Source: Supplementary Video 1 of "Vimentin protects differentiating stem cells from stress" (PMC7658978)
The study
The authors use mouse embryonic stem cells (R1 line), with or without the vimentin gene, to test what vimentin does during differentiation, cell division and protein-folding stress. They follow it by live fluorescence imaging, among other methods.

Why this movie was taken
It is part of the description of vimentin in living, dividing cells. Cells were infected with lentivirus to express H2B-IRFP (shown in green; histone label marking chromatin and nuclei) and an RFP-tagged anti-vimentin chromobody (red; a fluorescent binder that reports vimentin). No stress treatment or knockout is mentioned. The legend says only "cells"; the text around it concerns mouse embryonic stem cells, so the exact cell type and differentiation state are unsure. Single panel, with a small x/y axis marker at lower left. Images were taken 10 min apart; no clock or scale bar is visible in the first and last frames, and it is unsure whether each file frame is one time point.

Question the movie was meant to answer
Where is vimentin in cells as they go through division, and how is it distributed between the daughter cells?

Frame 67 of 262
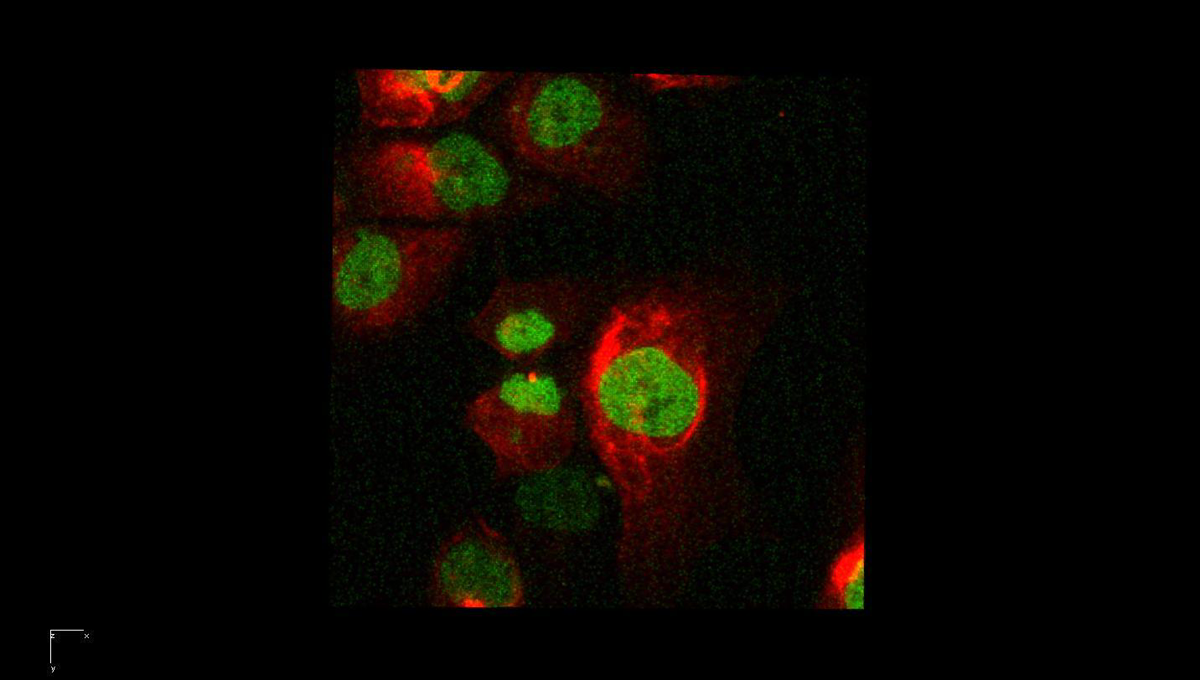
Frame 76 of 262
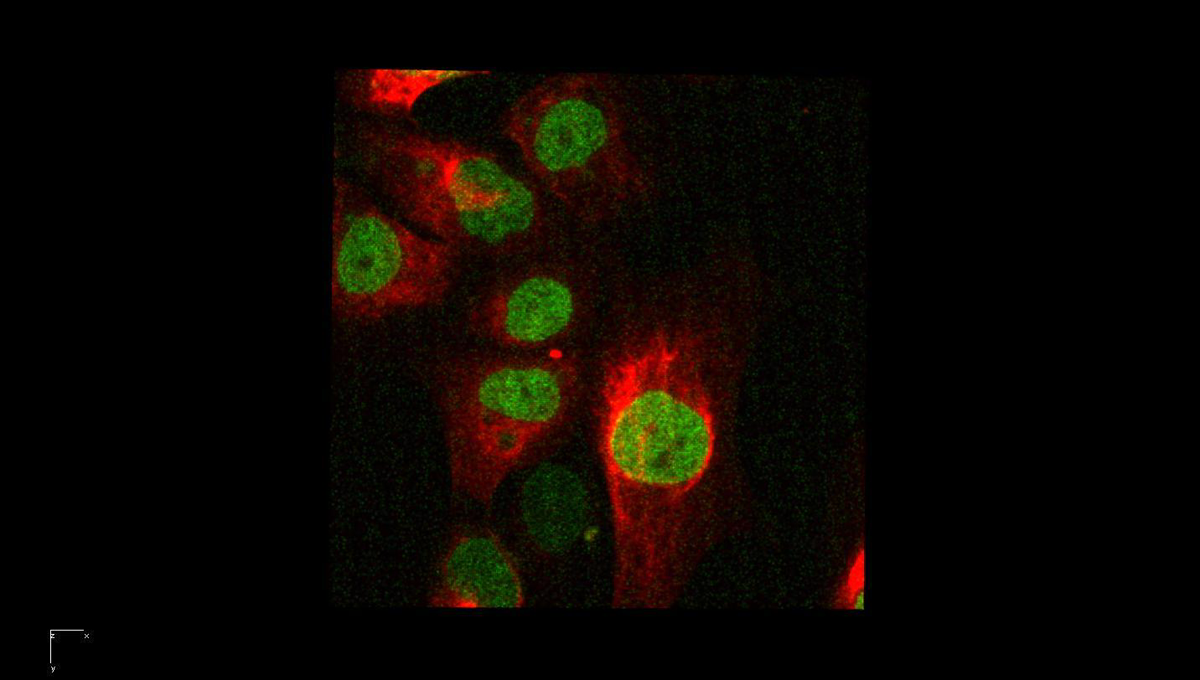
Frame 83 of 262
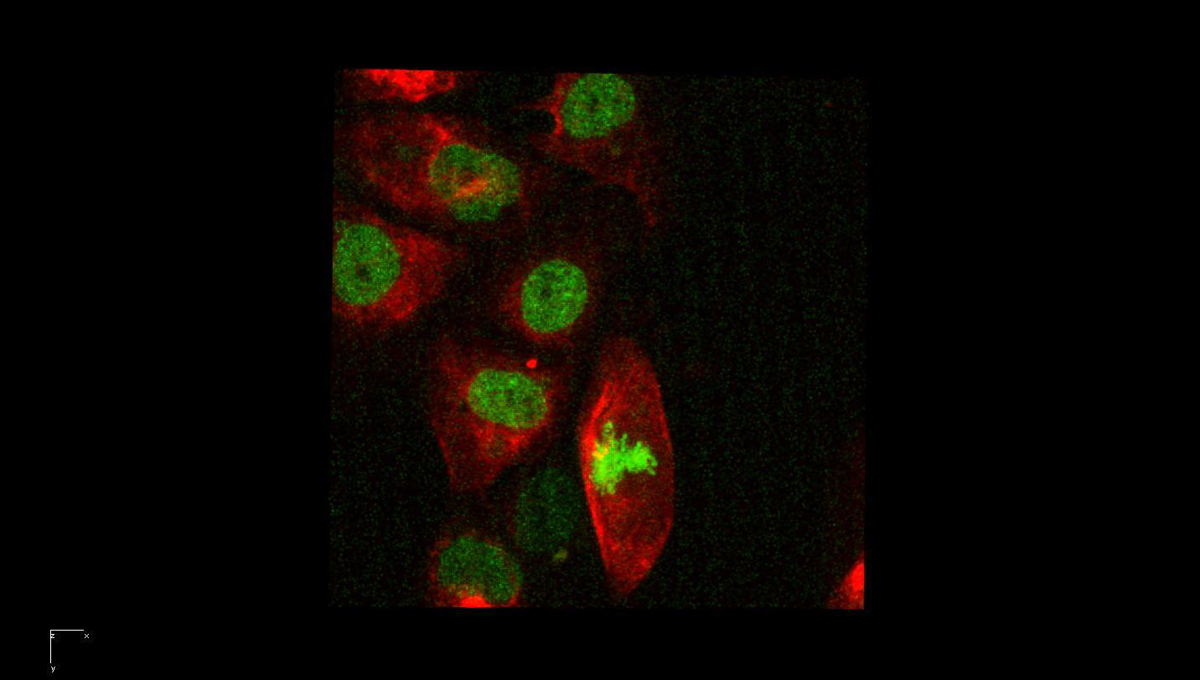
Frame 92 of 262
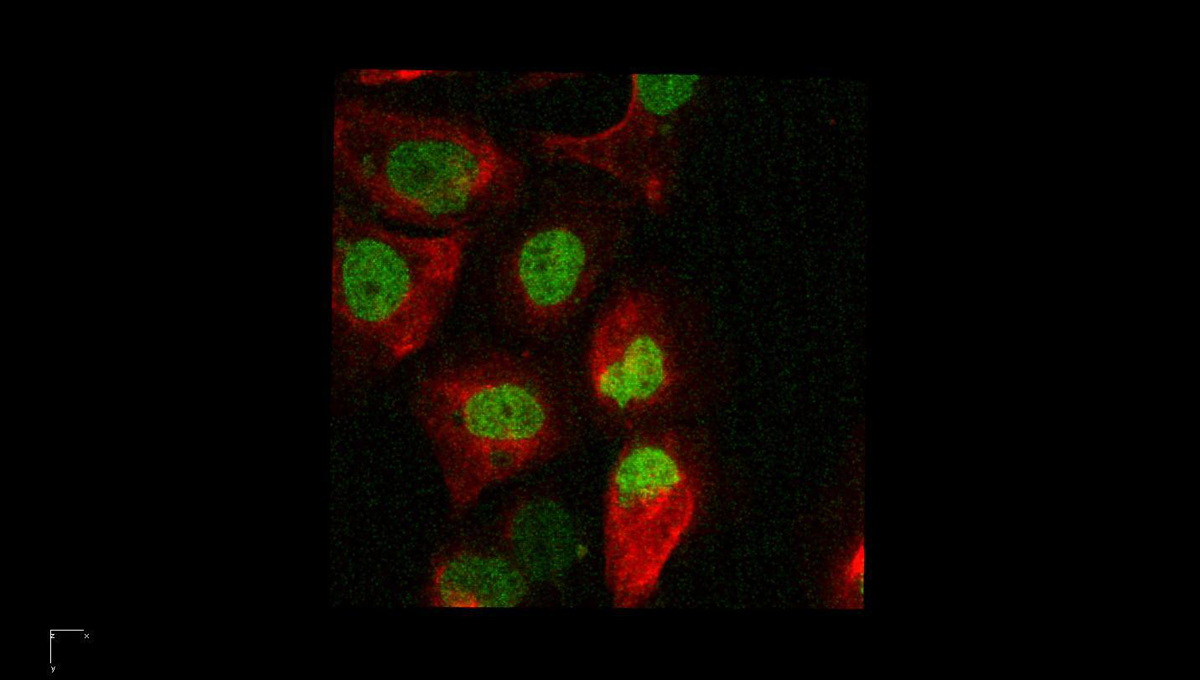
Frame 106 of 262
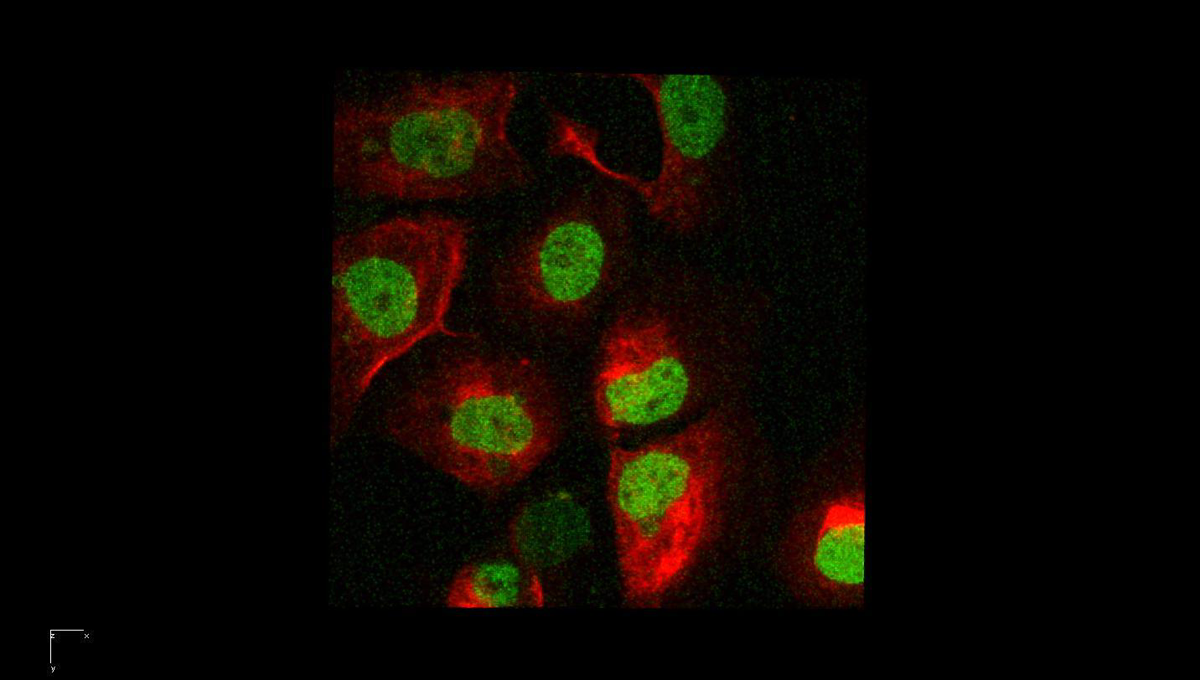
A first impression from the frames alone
Unequal vimentin inheritance is erased in some daughters but not in others. Seen: each followed division left one daughter with more chromobody signal, by degree. The notes measure the poor central sister at about two-thirds and then half of its sister's near-nuclear signal, matching it by frame 256. The left-edge cell, also a poorer daughter, carries dense cables late on, while the uppermost right cell stays comparatively dim. Inference: inheritance sets a starting amount, and later synthesis, turnover or gathering sets the level, with different outcomes between cells. Rising chromobody expression could mimic recovery.

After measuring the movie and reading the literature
Vimentin gap between sisters changes after division
In 4 of 4 measured divisions one daughter began with less vimentin-reporter signal per area than its sister, but what followed differed: in the best-followed pair the gap in total signal first widened, then held while both cells gained at similar rates, and closed only at the end.

The test that would settle the cause cannot be run here: the movie shows a lentiviral binder, not endogenous vimentin, in one displayed plane or projection with clipped pixels. What follows is about reporter signal.

The first reader said that each division leaves a richer and a poorer daughter, that the poorer central sister later matches its sister, and that other poorer daughters end differently. I tracked nuclei and measured cells in two ways.

The start is confirmed. In 4 of 4 measured divisions the poorer daughter had about 0.57-0.72 of its sister's signal per area, while the histone label differed by 15% or less. In 1 of 1 knockout division the densities were equal. By total signal the start is less clear: in C and D the first gap is small or absent by one of the two methods.

The central pair follows the reader's numbers near the nucleus, 0.69 to 0.50 to 1.12. Its total shows three phases. For about 25 frames the richer sister gains about three times faster and the gap widens. From frame 92 to 235 both gain alike, 10.1 and 10.0 per frame, so the gap is steady while the ratio climbs. Then the richer cell loses signal and the totals meet. I chose that middle window after seeing the curve. Density parity comes earlier, by frames 161-180, so 'erased' depends on the measure.

The other pairs do not repeat this. D widens to frame 187 and its poorer total stays at about half. B converges because its richer cell fades at the field edge. Equal gain holds in 1 of 3 followable pairs. The left-edge cell keeps a flat total while its brightest pixels brighten, which looks like gathering; its sister left the field, so it cannot count as erased or kept. The contrast between cells is therefore seen in levels but not shown in inheritance.

Movie 2 repeats the regain in 1 of 1 pair measured, with saturation, and its legend states it in words. The paper plots daughter inequality and rising vimentin during differentiation; I found no sister time course.

So the observation is partly right and the interpretation is compatible but untested. Rising reporter, rising vimentin, and cell shape all remain possible. The nearest opened paper is the source itself, which leaves only the rates in one pair as new. I rate the interest as low to moderate.

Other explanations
1) Reporter accumulation alone: about 50% as main cause of the rise. For: field red doubles. Against: A and B do not rise, and endogenous vimentin rises too during differentiation. 2) Active catch-up by the poorer daughter: about 10%. For: larger fold rise in C (3.55 vs 2.21). Against: equal absolute slopes in C; the poorer cell gains more slowly in the first 25 frames in C and D. 3) Shape, thickness or focus: rounded newborn cells hide signal, so the early widening, and late nuclear-region rise (C poor 108 vs rich 70), may be geometry; probable contributor, not excluded for lack of volume data. 4) Gathering: fits the left-edge cables (flat total, brighter top 5%). 5) Clipping: 2.0% in the rich C cell vs 0.8% at f241-250; can make late parity, not the earlier slopes. 6) Neighbour spill into C-upper from D-upper after about f200; cannot make f92-200 slopes. 7) Unequal cell size only: against, density differs here and not in 1 of 1 knockout division. 8) Different cell states: not testable, no marker.

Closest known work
Nearest opened: PMC7658978 (source): same inequality and, in the Movie 2 legend, regain by the poorer daughter. Left as new: only the rates in one pair. PMC6744490 (opened, passages): wild-type vimentin in SW13/cl.2 cells divides nearly evenly and tail mutants asymmetrically; no later regain in the passages read. PMC4544033 (opened, passages): vimentin chromobody; variable expression and unbound reporter, diffuse on vimentin knockdown. PMC3511357 (opened, passages): stem-cell division partitioning as a source of NANOG variation; same partition-then-synthesis frame. PMC4990281: abstract only. The source's ref 26 on cell lines was not found in the searches and not read.

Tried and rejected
My first reading, that an inherited gap is preserved in absolute terms, failed: the gap in C and D grew after division. Equal gain as a rule failed: 1 of 3 pairs. Fixed-radius and watershed regions were both used; they agree for C and in direction for D early, not for B early. Green nuclear label does not explain sister differences. Knockout totals were rejected as threshold-dependent and only density kept; its red channel is dim and may hold bleed-through. Left-edge cables could not be assigned cleanly where they meet a neighbour's tail.

